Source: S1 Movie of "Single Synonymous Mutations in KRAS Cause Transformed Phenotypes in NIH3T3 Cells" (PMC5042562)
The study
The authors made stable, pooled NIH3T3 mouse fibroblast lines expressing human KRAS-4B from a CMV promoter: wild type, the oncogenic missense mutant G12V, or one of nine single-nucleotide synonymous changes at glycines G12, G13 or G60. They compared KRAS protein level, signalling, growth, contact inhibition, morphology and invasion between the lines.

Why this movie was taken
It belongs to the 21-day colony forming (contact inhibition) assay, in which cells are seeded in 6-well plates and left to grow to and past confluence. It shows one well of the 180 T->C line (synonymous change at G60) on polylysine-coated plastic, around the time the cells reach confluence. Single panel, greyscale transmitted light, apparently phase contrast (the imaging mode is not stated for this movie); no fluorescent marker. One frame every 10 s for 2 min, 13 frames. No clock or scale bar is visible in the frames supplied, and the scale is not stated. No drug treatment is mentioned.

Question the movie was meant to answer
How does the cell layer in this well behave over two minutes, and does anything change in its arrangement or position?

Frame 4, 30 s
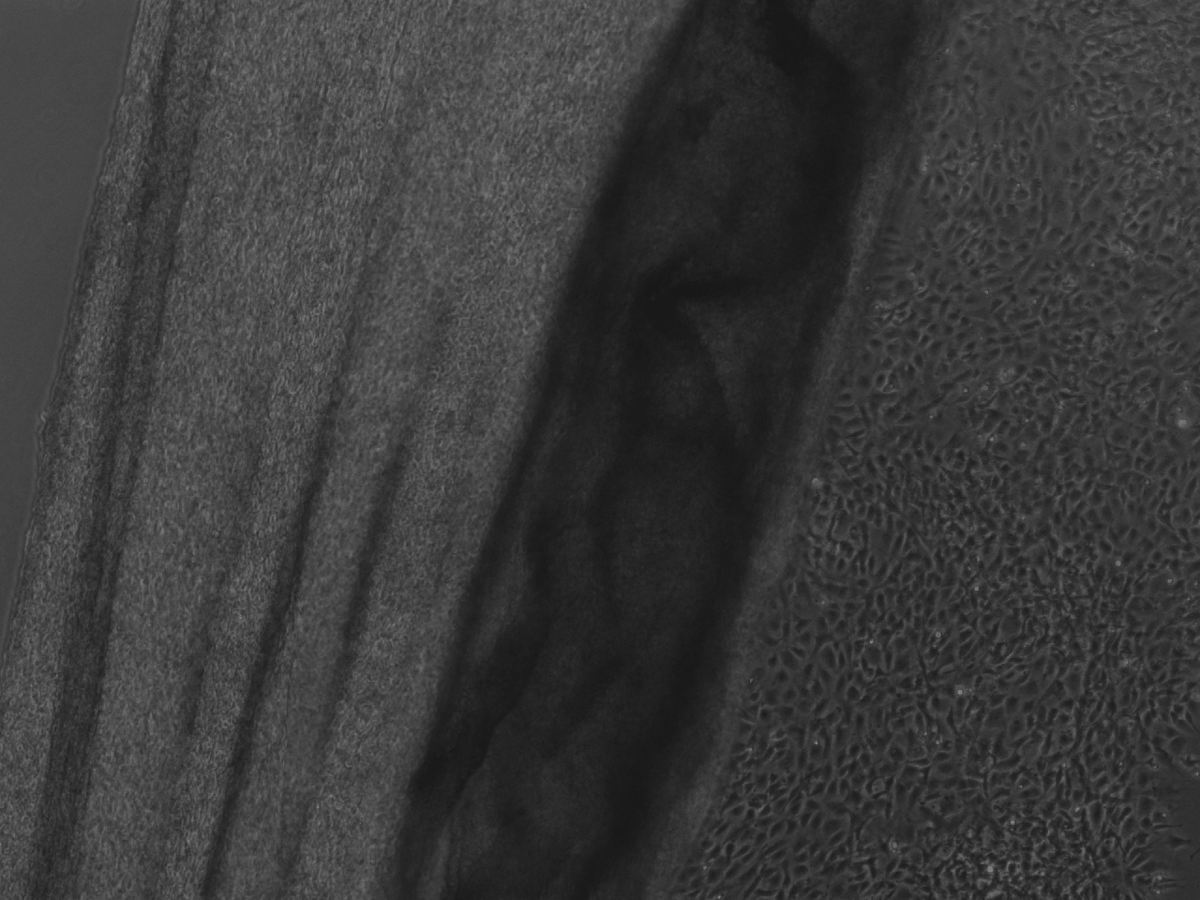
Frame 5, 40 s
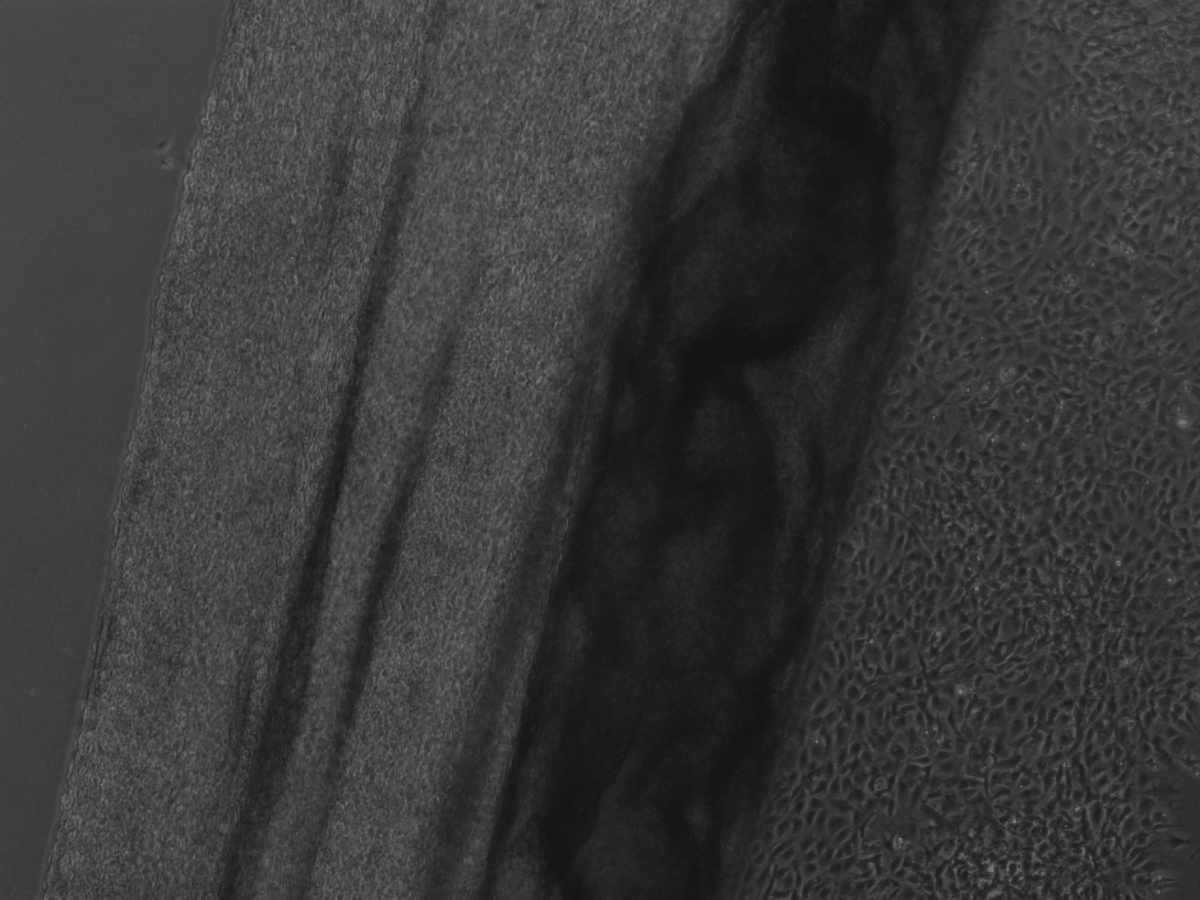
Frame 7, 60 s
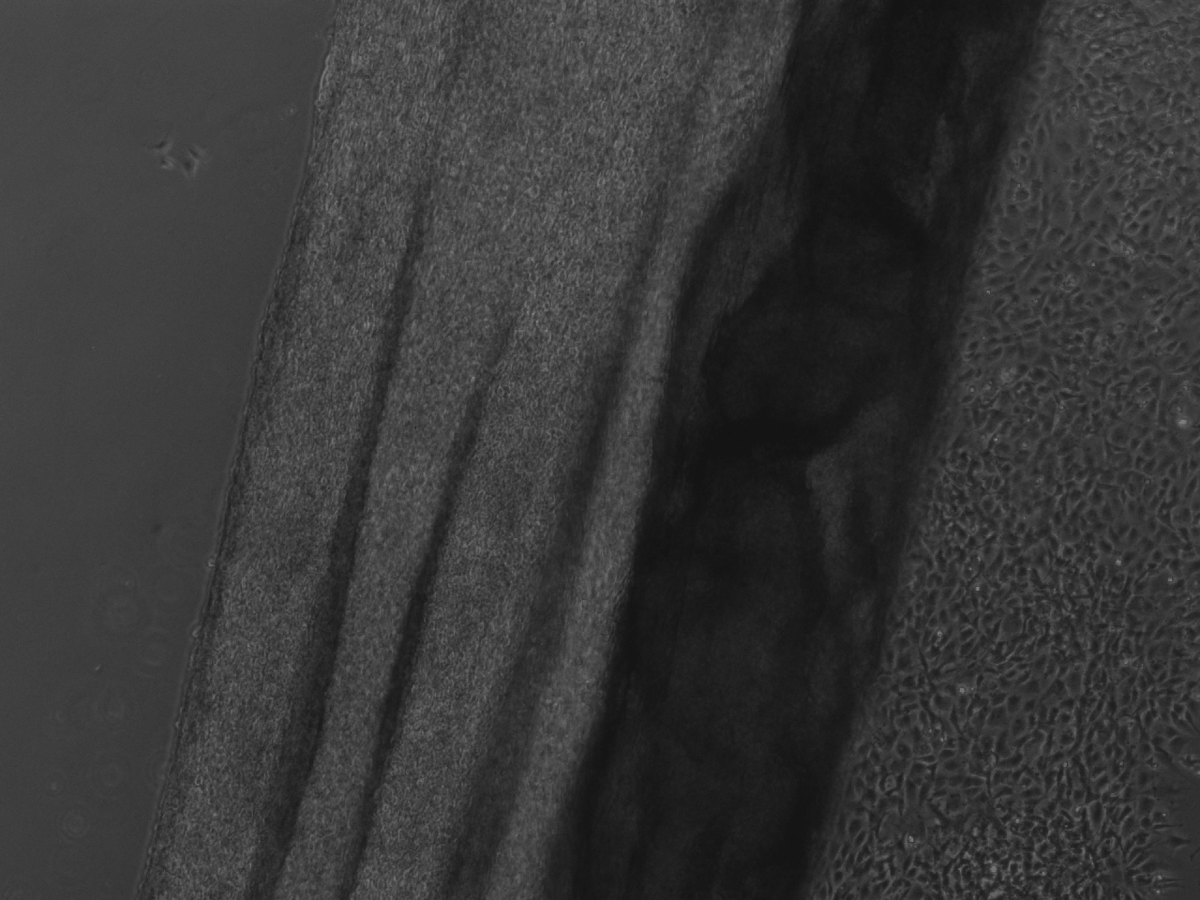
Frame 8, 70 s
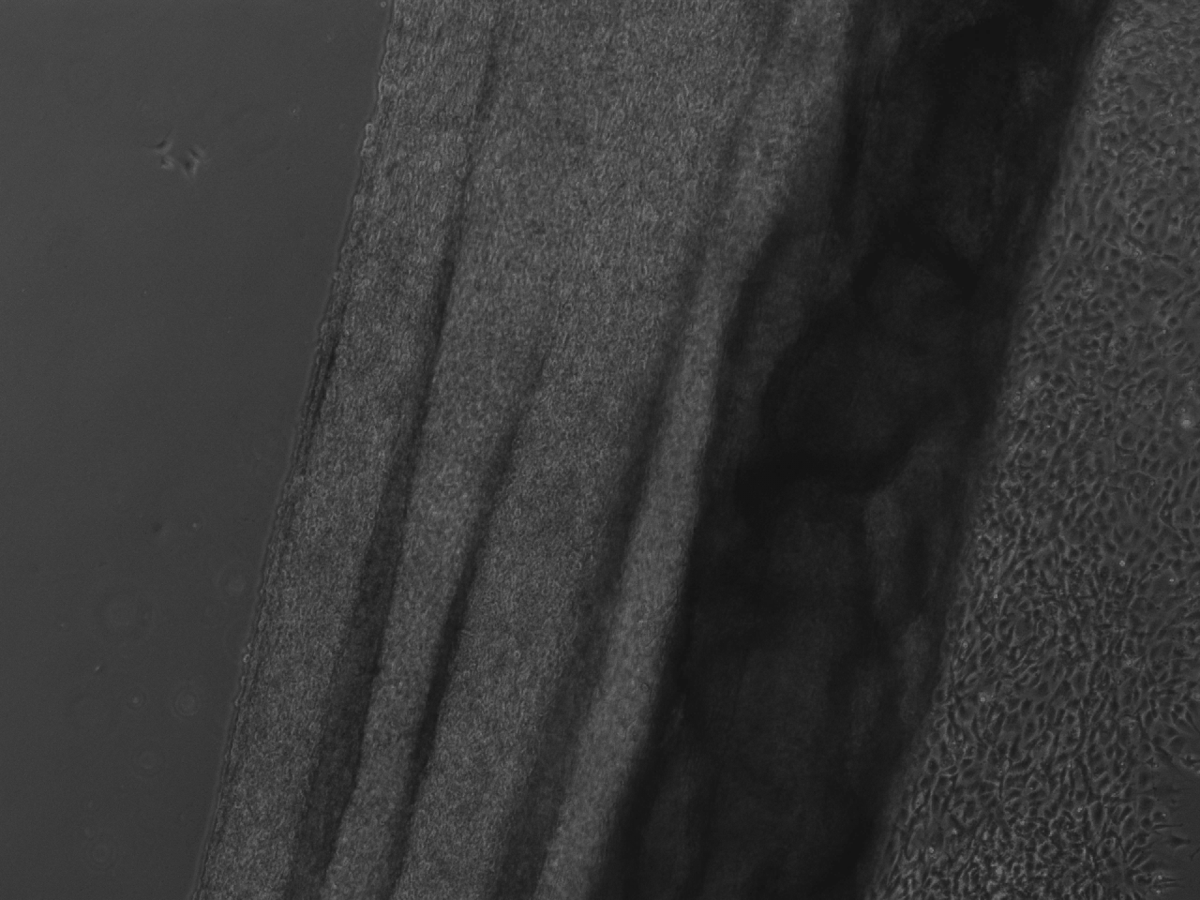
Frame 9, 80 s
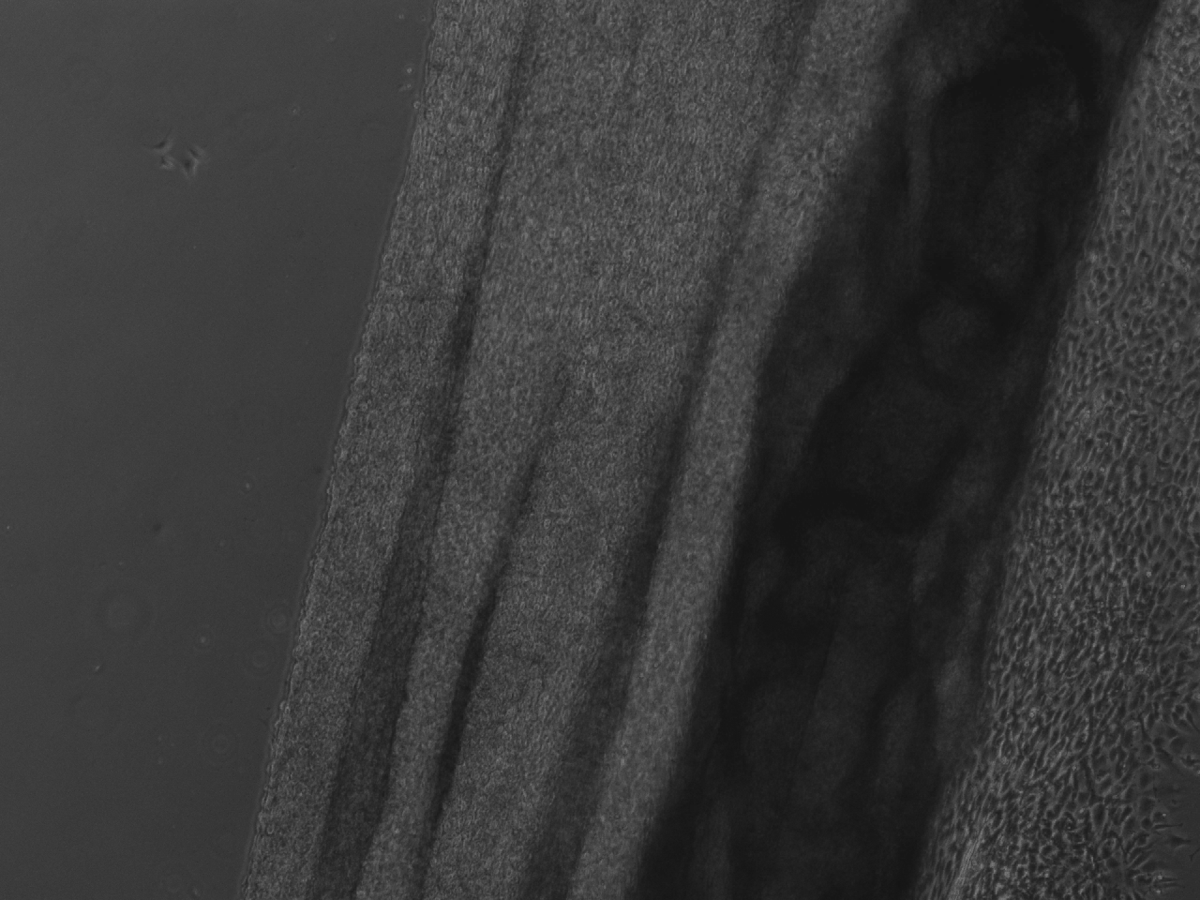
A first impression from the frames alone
Missing tissue: the sheet clears attached cells without becoming longer or wider. Seen: from 40 s on, front and trailing edge advance by similar amounts, band width is roughly constant, and almost bare plastic is left where cells stood at 0 s. Established: in a simple fold-back peel, the fold line travels about half as fast as the free edge, so overlap length must change; that does not match here. Inference: removed cells must be packed vertically into the opaque band, carried hidden beneath the sheet and scraped off at its rear, or exported along the front out of the field. The layer may be ploughed up as by a squeegee, which differs from simple peeling.

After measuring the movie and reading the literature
Detaching fibroblast sheet clears plastic without lengthening
In one well, a fibroblast layer coming off its dish moves as a wrinkled body of nearly constant length and removes almost all attached cells in its path, while the few cells it leaves in place are in the sparsest patches of the layer, which fits pulling through neighbours better than scraping but does not prove it.

This rests on one sheet in one well. The tests that would settle the mechanism (a side view, a nuclear count, a tension test) cannot be run here, and the optical-density balance that could be run was inconclusive because the band is nearly black.

The first reader saw that a dark band, the pale strip behind it and the rear edge advance together, clearing attached cells without the sheet growing, and proposed a squeegee. The observation holds. The plate is still. From 60 to 100 s the rear edge, band and front move 209, 210 and 204 px, while sheet length stays at 693-702 px in 5 of 5 frames. Against the reader's timing, length fell about 8% between 30 and 60 s. The strip was 97% covered before and 3.5% textured after.

A simple fold-back peel with its crease at the rear edge does not fit. Three of three wrinkles travel at roughly 0.75-0.85 of edge speed, and no stationary layer was detected beneath the strip, although a faint one could be missed. Release farther forward, under the band, is an inference.

Evidence against a scraper: four of four clear left-behind clusters, roughly 20 cells by eye, stood in the sparsest tenth or so of the layer. Patches with occupancy below 0.9 kept 13-41% of their texture; denser patches kept 0.4-1.4%. This fits a layer pulled off through its neighbours. It is not a rule: most material in sparse patches was also removed, one cluster matches its original image only weakly, and stronger adhesion of those cells is not excluded.

Evidence for a plough: between 60 and 70 s the attached layer ahead shifts forward, by 29 px at the front and 2 px about 240 px away, and its cells align with the front. Shortening of a tense layer toward its attached side would look the same. Before then cells more than about 40 px ahead hardly moved.

Tissue need not be missing. If the finer strip texture means contraction, the sheet already holds several times the cells cleared, and sideways sliding prevents a closed balance.

The paper reports the detachment, and S3 Fig shows the crumpled result. NIH3T3 layers on poly-D-lysine are known to peel spontaneously, shrink and leave few cells. What remains new is descriptive: the constant-length band, the siting of the spared cells and the compaction zone.

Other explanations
1. Squeegee plough by an advancing roll (about 20%). For: forward compaction zone about 250 px wide from 70 s, cells aligned with the front. Against: almost no push in the first 60 s while the front crossed some 800 px; clusters of spread cells survive passage of the whole sheet. Shortening of a tense layer toward its attached side would give the same compaction, so this test does not separate them.
2. Simple fold-back peel with the trailing edge as crease (about 7%). It needs a static lower layer and an overlap growing by about 209 px in frames 7-11. Length changed by under 10 px and no static layer was found. A faint static layer (amplitude below about 0.15) is not excluded, and before 30 s the rear edge is out of view, so an early flip remains possible.
3. Lateral export along the front as the main route (about 7%). Strip texture slides about 30-40 px per frame down the image, so some along-band transport is real; flux through the top and bottom borders is not measurable.
4. Rear-edge scraping of cells carried beneath (about 3%). The visible rear leaves clean plastic and intact spread cells.
5. Rear-edge curl or slow tread (may coexist). Material nears the rear by about 54 px in 40 s.
6. Fluid drag or a plate disturbance as the trigger. Not excluded; concerns the driving force only.
7. Left-behind cells simply adhere more strongly or lie in hollows. Not excluded; location in gaps is the only thing measured.

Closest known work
PMC13274700 (opened, passages), nearest. Same: NIH3T3 at high density on poly-D-lysine peel spontaneously, very few cells stay, the sheet shrinks strongly (stretch factor about 0.3 along the alignment), some roll or fold. Differs: PDMS, usually edge-cut, 5-25 min, no KRAS; pinned points stall the peel and sometimes had to be cut. What is left as new here: a constant-length translating band, left-behind cells sited in gaps, and a compaction zone ahead of the front, none described in the passages read.
PMC3599259 (opened, passages): dispase-lifted keratinocyte sheets shrink at once to 20-25% of area, less with blebbistatin. Differs: epithelial, enzymatic.
PMC6398478 (opened, passages): MDCK monolayers detach by contraction after confluence and blebbistatin stops it. Differs: tubes, days.
PMC5042562 (source, opened, passages) reports the detachment itself.

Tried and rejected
Stage drift or splice: rejected. Optical density as mass balance: inconclusive, near camera floor. Single-patch tracking in the strip: noisy; averaged correlation maps worked in most intervals but failed for frames 4-5 and 11-12 and often near the rear edge. First tracking ahead of the front lost cells at frames 8-10; neighbour-seeded tracking recovered frames 7-8 but failed within about 100 px of the front at 8-9, so later compaction is qualitative. Automatic left-behind detection also caught specks and rings; only four clear cell clusters were used. 'Isolated cells are always spared' was tested and rejected: most texture in sparse patches was removed too.

